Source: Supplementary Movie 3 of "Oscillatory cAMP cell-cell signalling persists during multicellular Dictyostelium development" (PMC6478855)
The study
The authors express an Epac1-based FRET sensor for intracellular cAMP in Dictyostelium discoideum and film it in aggregates, mounds and slugs, in wild type and mutants.

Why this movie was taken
It tests a drug on cAMP signalling at the mound stage. Cells (apparently wild type, Ax2 background) lie on a black Millipore filter; 5 mM caffeine, known to inhibit activation of the aggregation-stage adenylyl cyclase in early development, is added about 15 min into the recording. Single panel, false-coloured FRET ratio (465/525 nm emission); the colour bar runs from 0.4 (black/blue) through purple and orange to 1.4 (white). A higher ratio means more cAMP; a ratio, not an absolute concentration. The thin circle is the area measured for the time trace. 20x objective, 15 s per frame, about 32 min in total. No clock or scale bar is visible in the frames shown.

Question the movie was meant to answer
How does the cAMP signal in the mound behave over time before caffeine, and does it differ afterwards?

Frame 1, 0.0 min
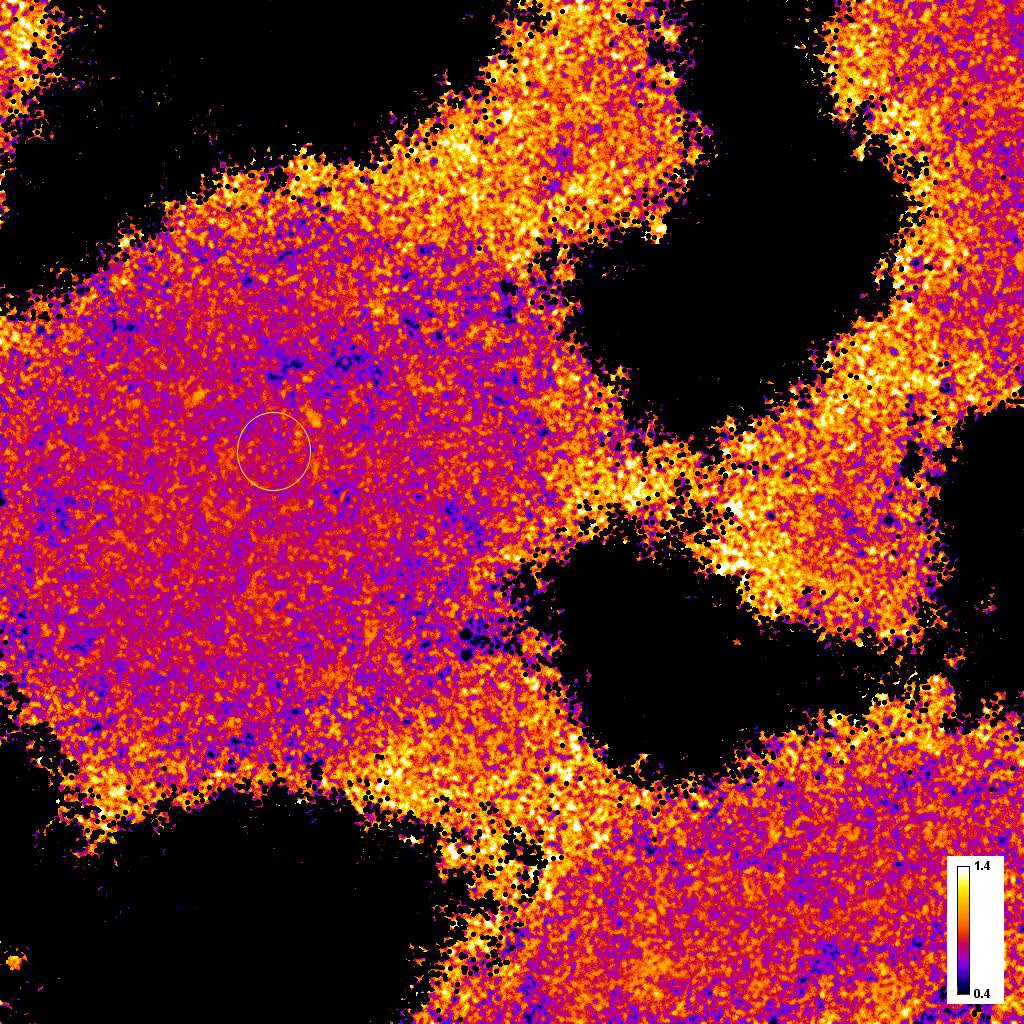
These are starved Dictyostelium amoebae that have gathered into mounds, still joined to neighbouring cell masses by bridges that are probably remnants of aggregation streams. In aggregating cells, extracellular cAMP binds the receptor cAR1 and activates the adenylyl cyclase ACA. The new cAMP is partly secreted and excites the next cells, while adaptation and phosphodiesterases (RegA inside, PdsA outside) reset the system, so the signal travels as periodic waves that guide chemotaxis. Each cell here reports its cytosolic cAMP: binding opens the Epac1 sensor, FRET falls and the 465/525 ratio rises. Caffeine, which blocks receptor-driven ACA activation in early development, will test whether mound-stage cAMP still depends on that relay.

At this moment, before the drug, cells in the interior of the large mound, including the measured circle, sit at a low-to-middle ratio without a clear wave front. They may be between pulses, or at a steady level; one frame cannot separate these. Cells at the margins and in the bridges read higher. That could mean more cAMP there, but dim, thin edges also bias a ratio, so changes over time within one region are the safer evidence. The fine speckle is probably mostly pixel noise rather than differences between individual cells.

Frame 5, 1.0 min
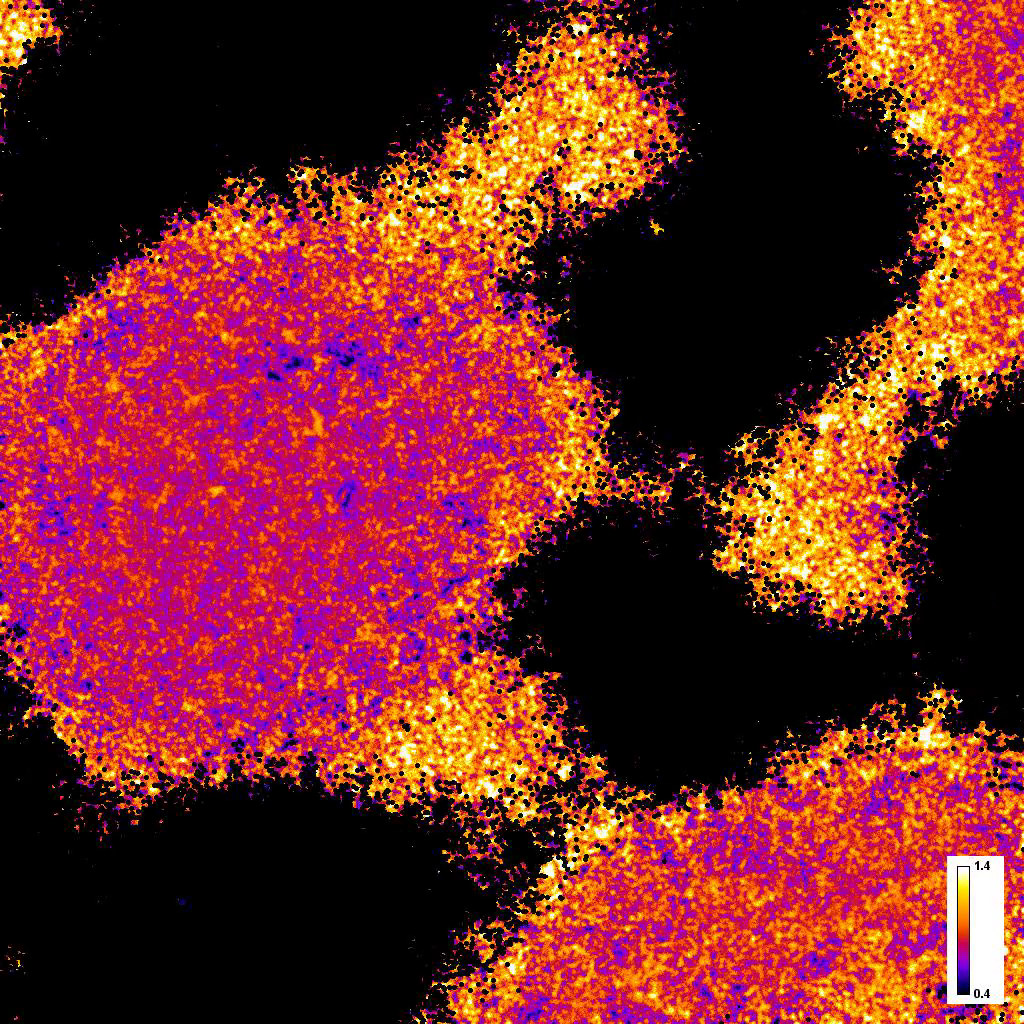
The interior cells of the large mound hold cytosolic cAMP at nearly the same low-to-middle level through this minute, so no relay pulse has reached them. The neighbouring large mound is already active: its interior ratio climbs from about 0.82 to 0.90 within the minute, in dense tissue, which looks like the start of a cAMP pulse, probably through receptor-driven ACA. One mass can therefore be quiet while another fires.

Cells in the small mass also change: their ratio climbs mostly within the first 30 s and stays high, and the adjoining arm rises with it. ACA activation could raise cAMP that fast. However, the thin connection to the large mound also frays almost to nothing, and the other thin edges recede together, much of it within 15 s. Amoebae crawling at roughly 10 µm a minute probably could not withdraw so quickly everywhere, so falling sensor brightness (bleaching or focus) likely contributes and may inflate the ratio there. I therefore correct my earlier advice: changes over time are safer only in thick, bright tissue such as the mound interiors.

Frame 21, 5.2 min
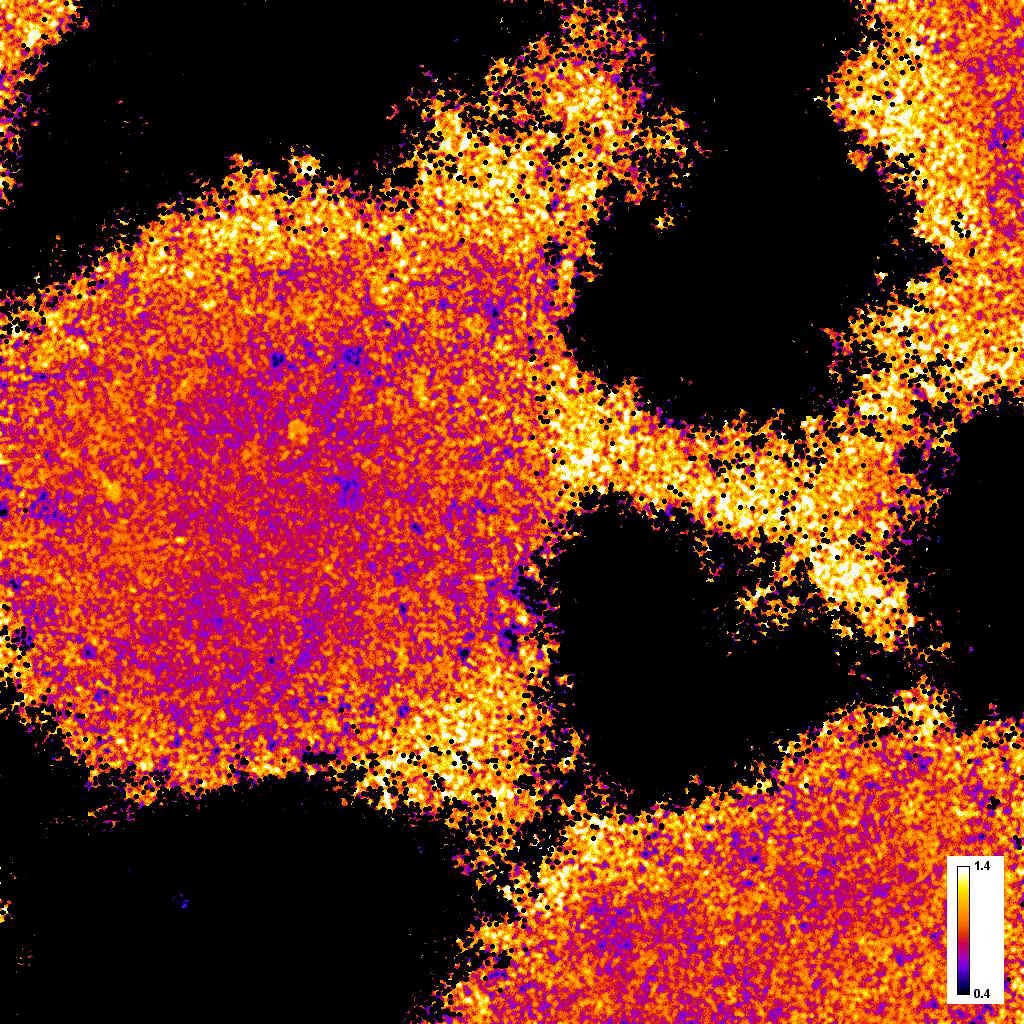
The large mound now fires a cAMP pulse, so the earlier low level was a quiet phase rather than a fixed set point. Cells near its centre raise cytosolic cAMP by about 3.1 min. The rise spreads outward over the next minute, and by 5.2 min the central cells have fallen back while cells nearer the margin are raised. This rise, spread and recovery fits relay through a receptor-driven cyclase, probably ACA, with adaptation and RegA ending each cell's response. The neighbouring large mound pulses slightly earlier, so the two are not firing in unison.

As the pulse moves outward, the frayed bridge to the small mass fills in from the mound side. Cells may be rounding up or piling together in response to cAMP; crawling alone is probably too slow, and a focus change could contribute. Because this signal returned, bleaching, which I suggested earlier, cannot be the main cause of its loss.

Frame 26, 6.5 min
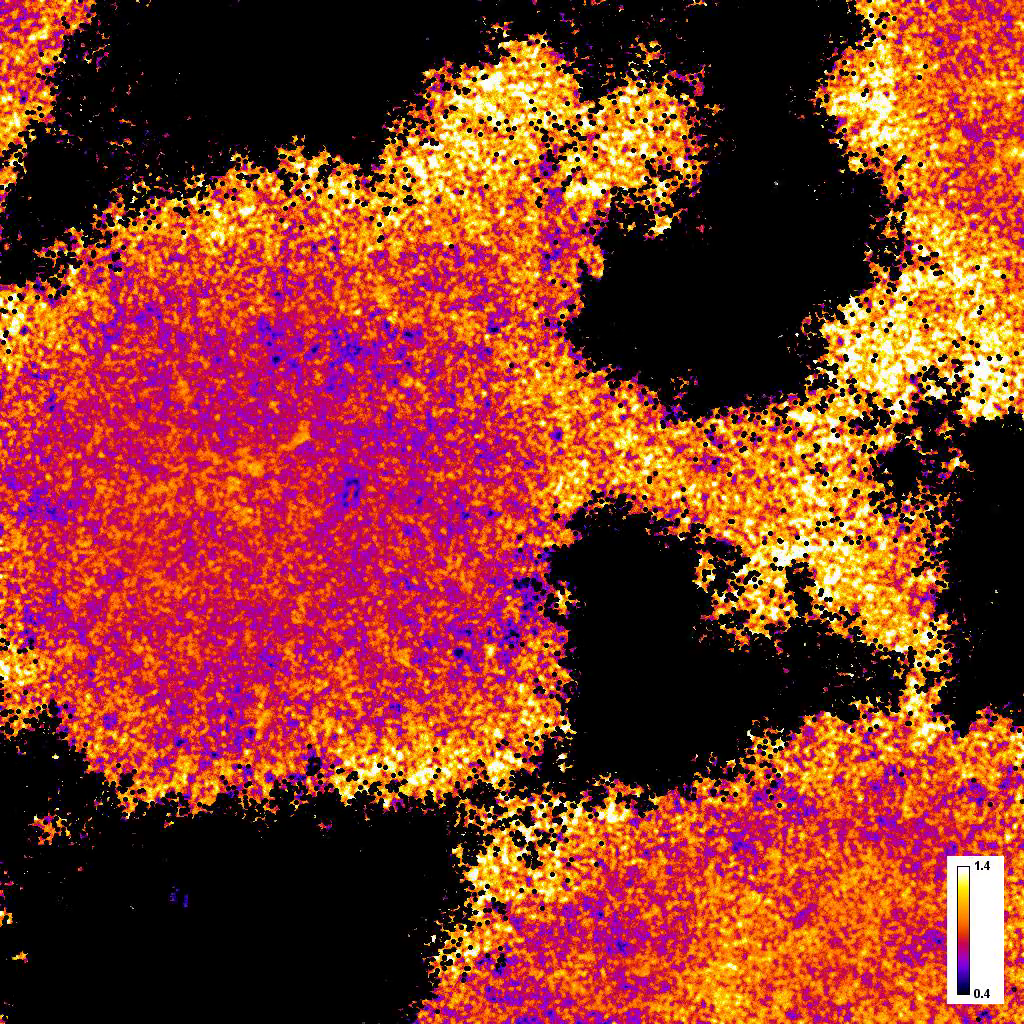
The large mound is finishing its pulse while its neighbour is already well into another. Behind the outgoing wave, the large mound's right and lower flanks drop to a low ratio, and the bridge recovers next: cells nearest the mound lose cAMP first, while those farther out, and the arm beyond, remain high or rise. This ordered recovery suggests that the signal passes from the mound into the bridge, as relay would do, with adaptation and RegA probably resetting cells behind it.

In the neighbouring mound, part of the interior rises from about 5.2 min and peaks near 6.1 min, while its flank toward the large mound stays low. Coming roughly three minutes after the same cells' last pulse, this suggests a repeating cycle with its own timing, although one interval cannot establish a period. The large mound's interior has warmed only faintly, not clearly a new pulse.

Cells at the bridge's far end also reach toward the neighbouring mound, and the large mound's upper outgrowth resolves into two lobes. Chemotactic regrouping is possible, but thin-edge detection could contribute.

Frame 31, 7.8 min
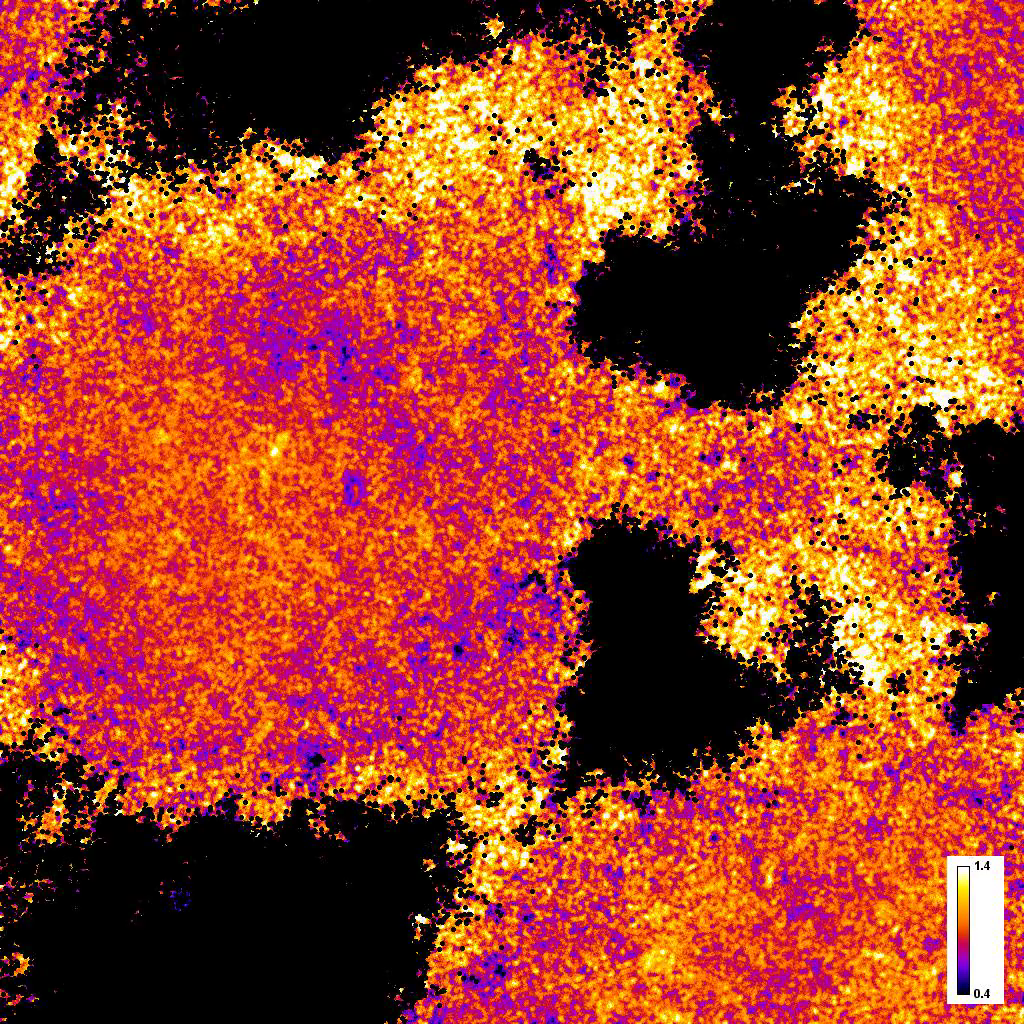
The large mound is now firing its second cAMP pulse. The faint central warming at 6.5 min, which I left undecided, was its onset. Cells near the centre strengthen their response from about 7.0 min, and by 7.8 min the raised region has spread, mainly toward the lower interior, while the upper interior and right flank remain low. Starting roughly four minutes after the first, this pulse supports a repeating relay cycle. The lagging cells may still be recovering from adaptation or awaiting enough extracellular cAMP.

The neighbouring mound is further through its cycle: its raised zone reaches toward the margins while part of its interior dips, consistent with RegA and adaptation resetting cells behind a wave.

The middle of the bridge has fallen below the part closer to the mound, so its recovery is not simply ordered outward as I described. Thickening there could also lower the ratio. Caffeine has not been added, so this rhythm is the baseline.

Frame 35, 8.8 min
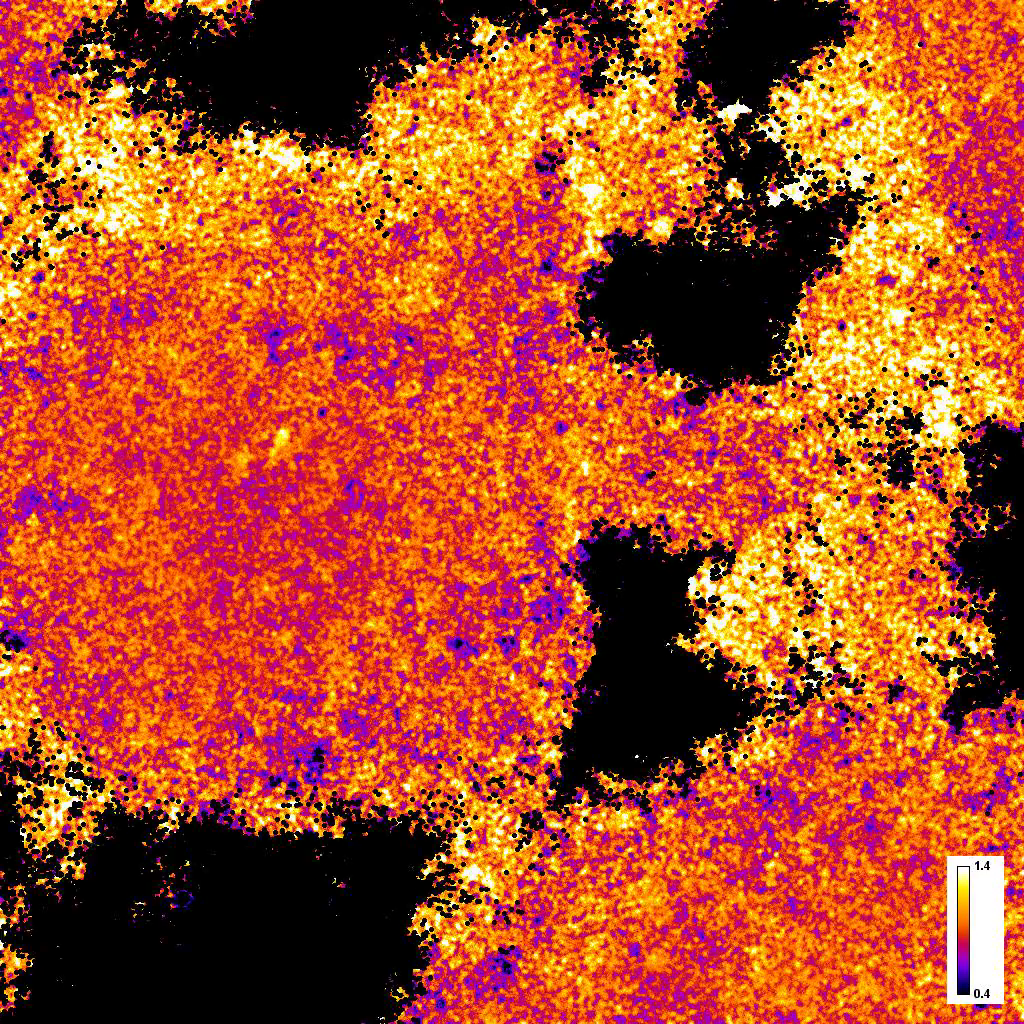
The large mound's second cAMP pulse now travels outward, as the first did. Cells around the centre begin to fall back by about 8.6 min and are lower by 8.8 min, while much of the upper interior and parts of the left and right flanks rise. So most of the lagging cells at 7.8 min could still respond and were simply reached later. Rise at the front with recovery behind fits relay through ACA, with adaptation and RegA probably resetting the centre. The front is uneven. A tiny central cluster that stays high and a small patch that stays low already looked that way during the first pulse, so they are probably local oddities, such as cells with unusual sensor levels, and not cells with their own timing.

The neighbouring mound's flank toward the large mound rises to a peak near 8.3 min and is already recovering by 8.8 min, so its wave has reached that edge.

Thin tissue at the large mound's upper left margin fills in as the wave approaches, as the bridge did earlier. This could be cells thickening or moving, but a cAMP-driven rise in the sensor's 465 nm emission could also make dim cells detectable.

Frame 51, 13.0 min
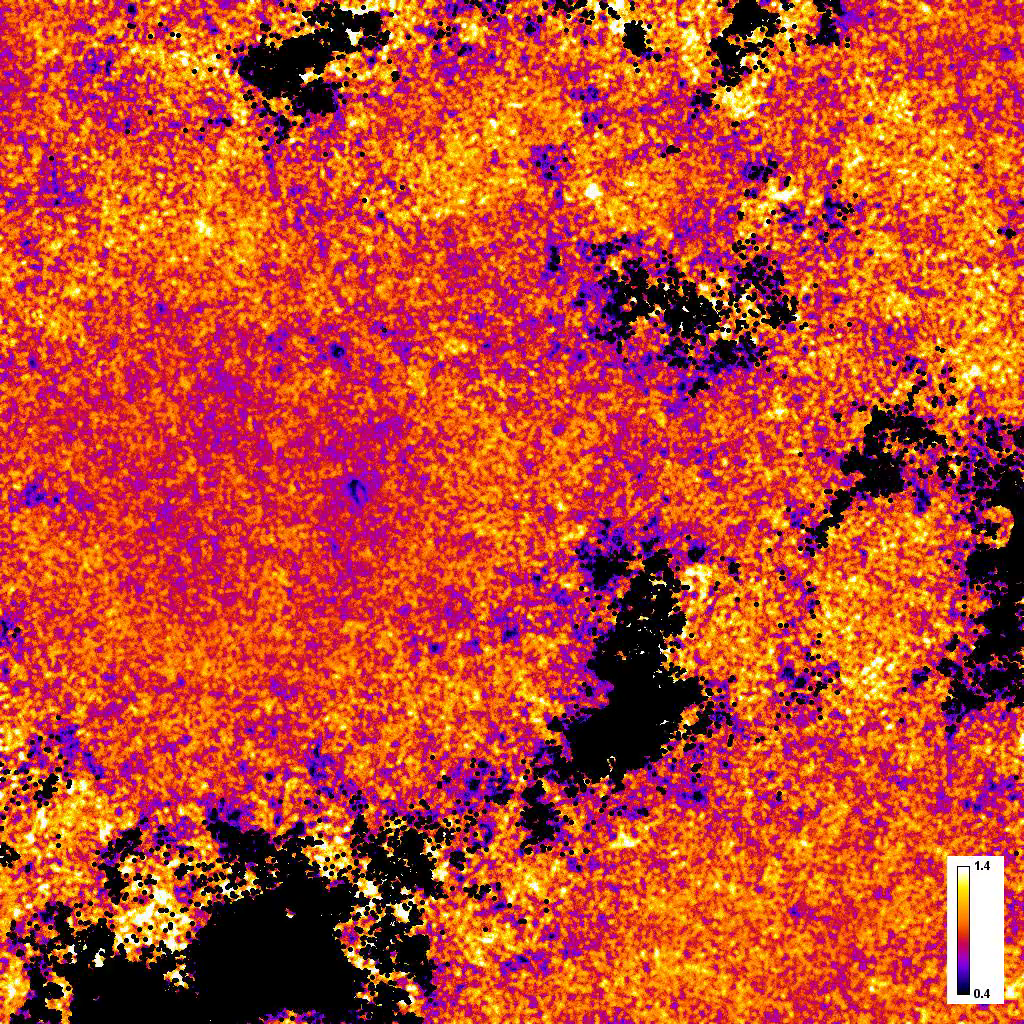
The large mound completes another cAMP cycle, now its third pulse, so the rhythm before caffeine is sustained. Its interior falls low by about 9.9 min, then cells left of centre and in the centre raise cAMP from about 10.1 min. Most of the interior is raised by 11.7 min; the centre, which peaks near 11.2 min, then recovers, and by 13.0 min it sits low inside a raised zone reaching toward the lower, right and upper flanks. The repeat fits excitation through ACA followed by adaptation and RegA-driven recovery. At the centre it comes about 3.4 min after the second pulse, against about 4.4 min between the first two, so the cycle may be quickening. Period is known to change with stage: in other work it was 5.6 min in aggregates, 2.5 min in loose mounds and 4.7 min in tight mounds (PMC6345914).

The arm beyond the bridge falls until about 12 min, then rises by 13.0 min, so it too can change its cAMP. Gaps between the masses shrink steadily, through both high and low phases, while thin margins lose their very high ratio. Cells may be spreading or moving in, but a focus shift is possible. This weakens my suggestion that rising cAMP made dim edges detectable, and suggests their high ratio was partly thin-edge bias.

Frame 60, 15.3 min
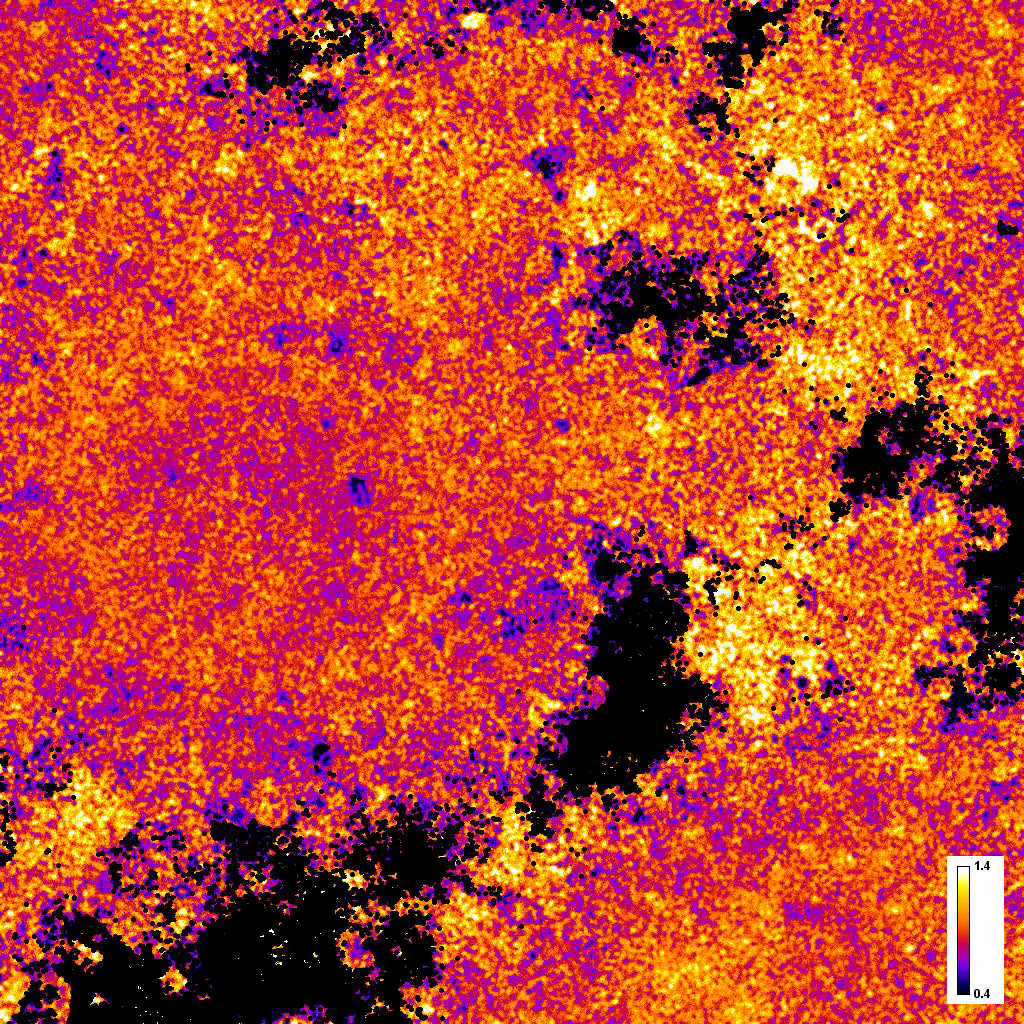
The large mound fires a fourth cAMP pulse before its third has fully left. While the third wave clears the flanks, cells at the centre raise cAMP again from about 13.3 min and peak near 14 min, more weakly than before. By 15.1 to 15.3 min the centre is low once more inside a raised, incomplete ring, and the upper interior is rising, so this pulse too travels outward through ACA relay with adaptation and RegA-driven recovery behind it. It starts barely three minutes after the third, so central cells are cycling faster than at first. Firing again that early, before full recovery, could explain the weaker response.

The arm beyond the bridge carries a wave of its own. Cells on its outer side peak near 14.0 min, then fall as cells closer to the large mound rise; the small mass shows a similar inward shift. Meanwhile the bridge recovers and rises again, first on its mound side. Signals therefore seem to approach from both directions, so I correct my picture of the mound simply driving its neighbours: separate relay sources probably coexist.

The neighbouring mound's flank dips around 14.0 min and begins rising again. Caffeine is due about now, but no loss of signalling is visible. The gaps have stopped shrinking.

